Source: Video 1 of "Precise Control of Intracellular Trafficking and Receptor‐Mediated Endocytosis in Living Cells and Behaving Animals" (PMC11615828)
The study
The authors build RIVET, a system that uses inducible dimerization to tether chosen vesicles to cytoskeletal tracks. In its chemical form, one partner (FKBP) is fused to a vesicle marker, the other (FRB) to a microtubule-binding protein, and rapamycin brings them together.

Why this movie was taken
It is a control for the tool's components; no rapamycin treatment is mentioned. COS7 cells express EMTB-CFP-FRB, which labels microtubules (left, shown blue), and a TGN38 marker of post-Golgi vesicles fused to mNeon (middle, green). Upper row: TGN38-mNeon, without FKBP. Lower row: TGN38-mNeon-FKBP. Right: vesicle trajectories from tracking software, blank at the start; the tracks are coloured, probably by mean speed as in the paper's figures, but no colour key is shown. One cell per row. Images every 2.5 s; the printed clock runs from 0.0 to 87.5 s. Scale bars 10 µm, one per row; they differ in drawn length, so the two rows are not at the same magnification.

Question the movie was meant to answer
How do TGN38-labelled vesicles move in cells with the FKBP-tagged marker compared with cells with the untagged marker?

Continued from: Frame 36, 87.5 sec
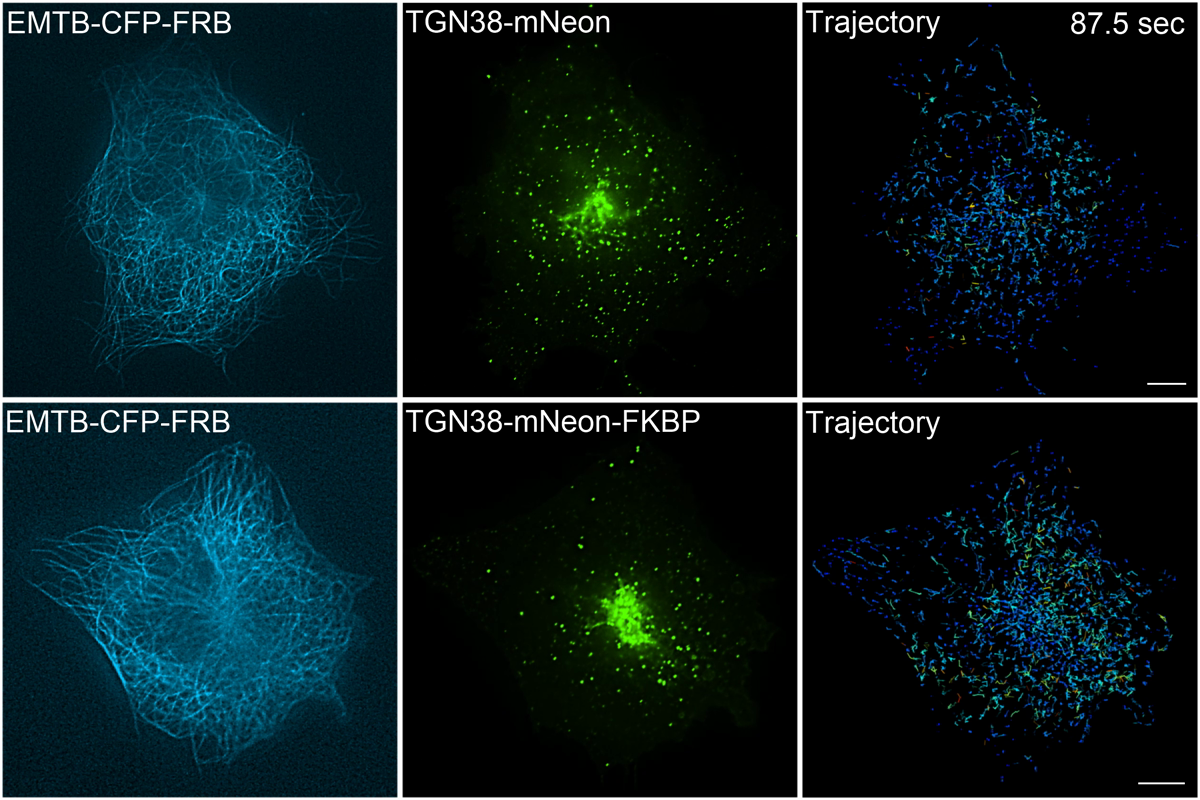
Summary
COS7 cells exchange TGN38 between the trans-Golgi network (TGN), plasma membrane and endosomes in small carriers, generally moved along microtubules by kinesin and dynein. At 0.0 s both cells have intact EMTB-marked arrays, a compact TGN near the point where microtubules converge, and scattered puncta. By 20.0 s most tracks are a micron or two long and a minority longer, which fits brief motor-driven runs between pauses. In the untagged cell, one peripheral vesicle glides about 4.3 µm inward (30-52.5 s), then reverses and travels nearly 6 µm back (57.5-80 s). By 45.0 s some tracks in the FKBP cell's pointed protrusion follow its parallel microtubules, whose foremost ends withdraw about 4 µm from the tip by the end. No carrier is tracked from TGN to edge, and bright puncta near the FKBP cell's upper tip stay within about 1.7 µm of their starting points. Both TGNs and, outside that protrusion, both arrays keep their overall form, so traffic looks close to steady state, although membrane flow was not measured and the tracks probably include both outgoing carriers and endosomes.

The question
Partly answered. FKBP-tagged vesicles move in the same stop-and-go way as untagged ones: short tracks dominate both cells, and about a quarter of the vesicles that could be followed move more than 2 µm in each. The typical step per 2.5 s is about 0.14 µm in the FKBP cell and 0.10 µm in the untagged cell and hardly changes over time, whereas in the authors' rapamycin movies it falls to less than half as TGN38 vesicles halt. So this movie shows no obvious tethering without rapamycin, in line with the authors' legend that the tag does not affect motility. The FKBP cell's larger share of faster-coded tracks persists after allowing for magnification, but cell-to-cell variation could explain it. With one cell per condition, no colour key and 2.5 s sampling, the movie cannot establish equal speeds or exclude weak binding.

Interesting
1. TGN38 vesicles in the untagged cell's side lobe hardly move although microtubules reach it; their typical step is under a third of that in the mid-cytoplasm. Few engaged motors or actin-based anchoring could hold them. The pattern is clear, the cause unknown. Faster imaging with actin disruption and motor labelling would help.

2. The untagged vesicle that reverses near the upper margin largely retraces its path, with steps up to about 0.6 µm/s. Opposing motors on one vesicle, or a switch between oppositely oriented microtubules, could do this. I am confident of the reversal, not of the mechanism. Labelling microtubule plus ends and inhibiting dynein would help.

3. In the FKBP cell's protrusion, longer tracks parallel the microtubules, while puncta at the tip barely move and are left ahead of the microtubule ends as these withdraw. Loss of tracks or cortical docking could hold them; shortening and backward sliding of the microtubules are not distinguished. Confidence is high for the withdrawal, low for its effect, since the tip puncta were already still. Plus-end markers and brief nocodazole treatment could test this.

